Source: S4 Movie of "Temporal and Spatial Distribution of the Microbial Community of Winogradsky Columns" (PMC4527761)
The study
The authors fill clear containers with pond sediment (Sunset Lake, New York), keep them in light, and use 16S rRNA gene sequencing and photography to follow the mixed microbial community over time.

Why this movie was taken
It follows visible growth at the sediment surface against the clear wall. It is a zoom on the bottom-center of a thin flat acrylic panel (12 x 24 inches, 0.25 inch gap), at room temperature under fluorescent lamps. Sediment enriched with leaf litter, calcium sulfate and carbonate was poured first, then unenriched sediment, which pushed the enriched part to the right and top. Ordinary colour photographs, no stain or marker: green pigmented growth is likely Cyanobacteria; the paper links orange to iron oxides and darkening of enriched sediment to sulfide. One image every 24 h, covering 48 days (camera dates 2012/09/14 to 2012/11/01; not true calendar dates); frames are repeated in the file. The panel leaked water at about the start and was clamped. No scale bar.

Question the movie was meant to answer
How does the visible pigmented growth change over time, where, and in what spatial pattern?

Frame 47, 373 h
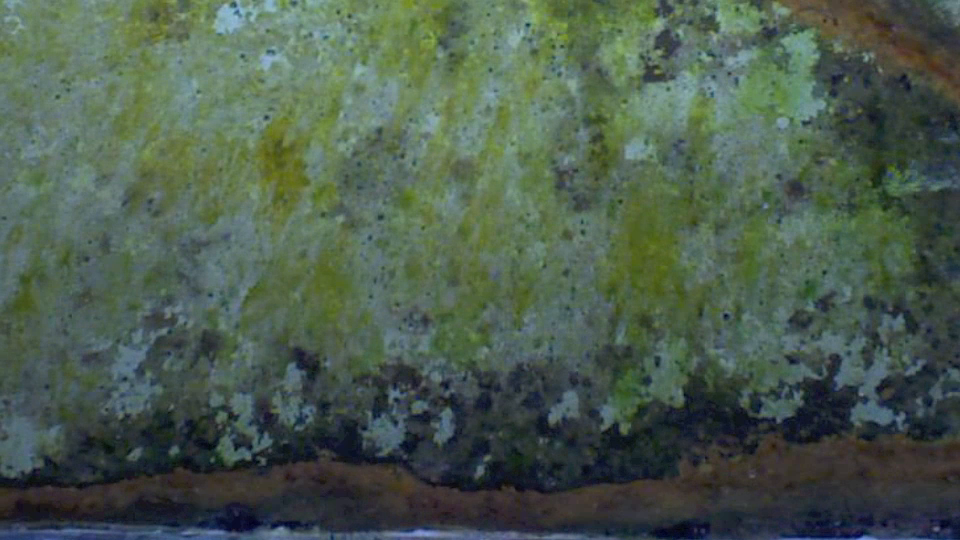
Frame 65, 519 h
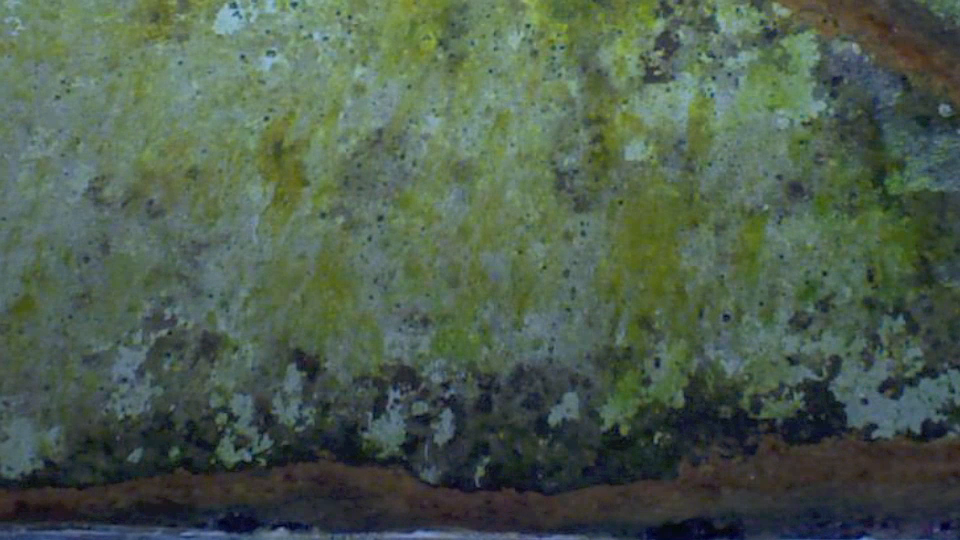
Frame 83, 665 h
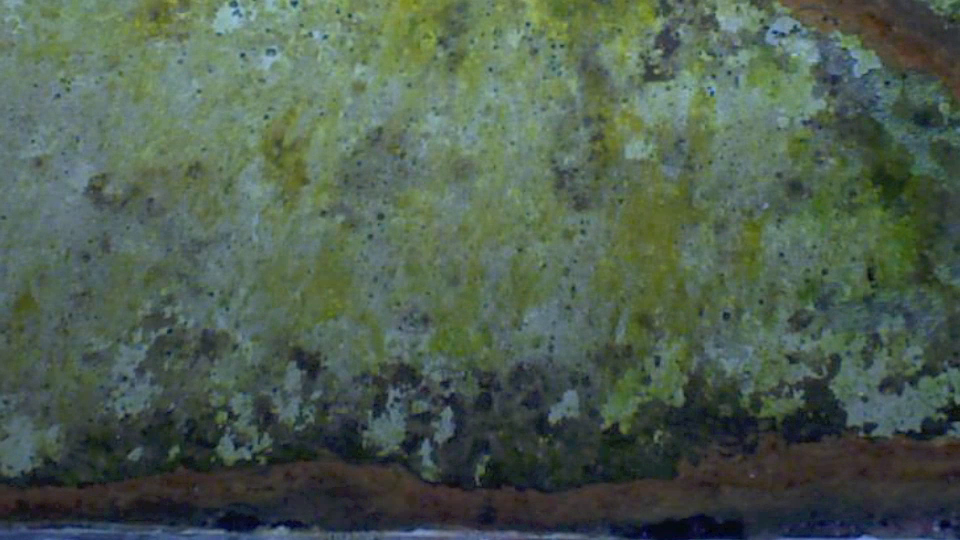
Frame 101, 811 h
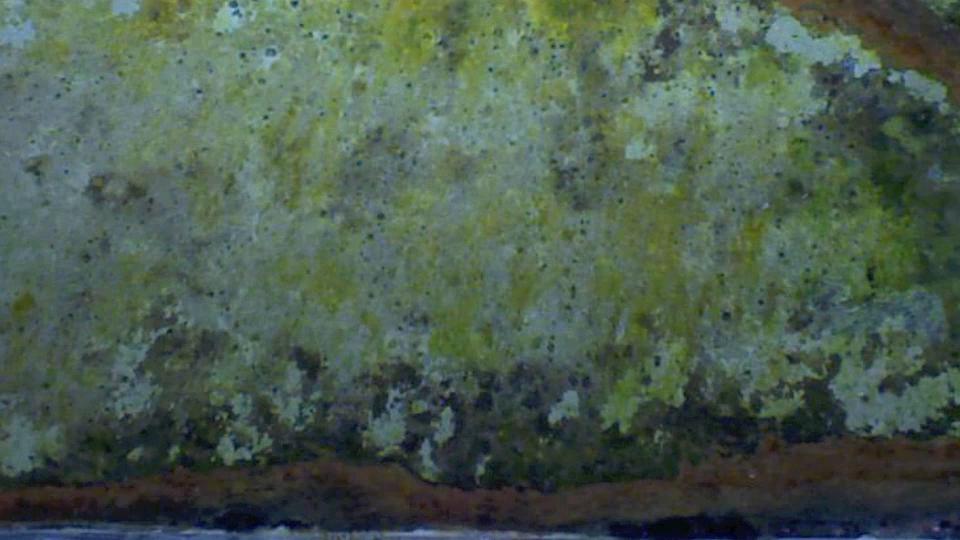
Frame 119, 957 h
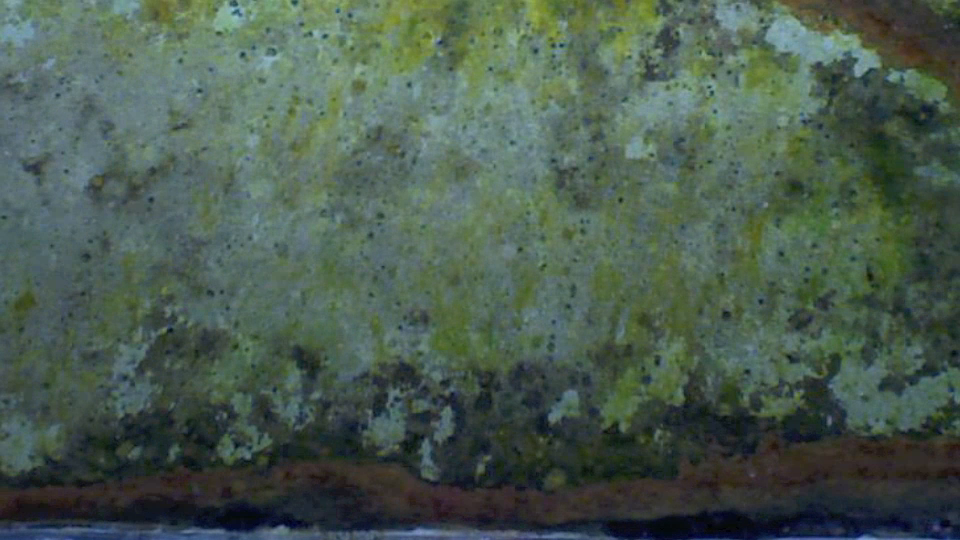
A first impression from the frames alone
Loss of mature phototroph cover proceeds from left to right and stops short of the right flank. Seen: the left flank is largely grey by about 811 h. The left-centre amber patch thins from about 350 h and breaks into streaks. The right-centre patch is still dense at 519 h but mottled and sparse by about 957 h. The right flank stays green to 1152 h. Known from other systems: phage, predatory bacteria and grazers can clear mats from a focus; nutrient exhaustion, self-lysis and gliding can also thin them. Inference: the order fits something spreading, or a gradient set by sediment composition or by the leak and clamps on the left. The spared flank borders the enriched sediment, so nutrient or sulfide supply from there may protect it. The cause is unknown.

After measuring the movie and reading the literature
Green growth faded patchily, partly in age order
On one mud panel, green and amber growth faded earlier at the left than further right, but only about the left quarter looks like a moving clearing front (already published by the authors); elsewhere fading weakly followed when each spot had greened, and the "spared" right side was still greening in and later partly faded.

First, the limits. All four movies show one panel, so nothing is replicated, and no organism or chemistry was sampled at the clearing edges. The cause is untested; the authors themselves say phage remains to be confirmed.

Sediment behind a clear wall greened, turned amber and then lost much of its colour. The first reader saw loss move from left to right and spare the right flank. I tested order, spread and sparing separately.

The order is real for the three patches named: half-loss at 665, 779 and 1006 h. Lighting and drift are too small to explain it.

The spread is seen only at the left. A fixed-threshold map clears at 470, 665, 836 and 973 h in four successive bands over about 210 px. That is about 0.33-0.36 cm a day on an inferred scale, close to the 0.45 plotted for the rightward arm of the authors' zone P1, whose wave front they describe. The same trend tested cell by cell is not significant. Further right the order breaks, and another area clears early near the centre.

Across the left and centre, 102 of 144 cells could be timed. Greening time predicted loss with position held constant (0.30; 0 of 143 shifted maps matched it), while position given greening time was 0.02. Synthetic single fronts gave position correlations of 0.62-0.95; the data gave 0.36. This speaks against one steady front across the view. It does not establish ageing: with a second loss measure (79 cells) the two effects were 0.27 and 0.20, one pale area peaked early but faded late, neighbouring cells are related, and the method did not clearly recover the known front in S2.

The sparing is misdescribed. The right flank began pale or dark and was still greening at the end. In the 248-day movie it peaked near day 88 and then partly declined; all five areas measured there rose and fell. Some green persists on the right much longer, so weak protection is not excluded.

My reading is a published local clearing at the left over staggered bloom and decline elsewhere, at about 0.5; separate clearing foci in the centre are the main rival at about 0.3. In another biofilm amoebae outdid phage over the long term, so grazers remain possible agents. The main finding is in the source paper. What is left is a modest age link and a late, partial right-flank decline, both from one panel.

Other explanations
Single steady front across the whole view: about 0.07. For: patch order (3 of 3), x 0.36, x given rise 0.20 under one measure. Against: synthetic fronts gave 0.62-0.95; at about 10 px/day from 470 h it would reach x = 650 px near 1950 h, not 1006 h.
Several separate clearing foci (phage as the authors suggest, grazers, predatory bacteria) in the centre too: about 0.3. For: early-clearing area near x = 450-600 px; the paper's P1-P3. Against: greening time predicts loss; radial fits in S2 and S4 were weak; no organism was sampled. It can coexist with age dependence.
Gradient from leak or clamps: about 0.05. For: leak began about when this movie starts. Against: clamps lie along the whole bottom edge.
True protection of the right flank by enriched sediment: about 0.1. For: it stays green longest and some remains late in S1. Against: it greened late and partly declines after d88. Nutrients and sulfide were not measured.
Lighting or colour artefact: below 0.05. About 5% reference drift is small beside patch falls of 0.3-0.4.

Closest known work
Nearest, opened: PMC4527761 (source). Same panel, clearing, left wave front, right flank visible in Fig 7B, phage suggested. Left as new: only the modest link between greening time and loss time, and the later partial decline of the right flank.
PMC4264894 (opened, passages): amoebae reduced a Serratia biofilm over the long term, phage had only a minor long-term effect; different organism, no spreading front.
PMC6129581 (opened, passages): active cyanophage infection in hot-spring mats; no imaging of clearing.
PMC4125166 (opened, keyword search only): Winogradsky columns; no match for phage, plaque, time-lapse or disappear.
PMC8066431 (not opened, abstract): phototrophic bloom in a lagoon; different system.

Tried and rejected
Radial origin: best fits rho 0.38 (S2) and 0.40 (S4), but 0.08 and -0.09 given peak time; no origin accepted. The cell-wise method did not clearly recover the published P1 front in S2, so its failure to find local fronts counts little; it does detect synthetic fronts spanning the view. Raw rise-loss correlation is not diagnostic, because synthetic fronts give 0.51-0.66 too; only the partial value is. Peak time was set aside as an age measure because peak and loss are coupled. Half-loss to bare gave a residual position effect of 0.20, which goes against my reading. The 102 cells include the left sweep; the rise-loss partial was not recomputed without it. First analysis run failed on indexing. Eight literature searches returned no other report of spreading clearance in a sediment phototroph film.

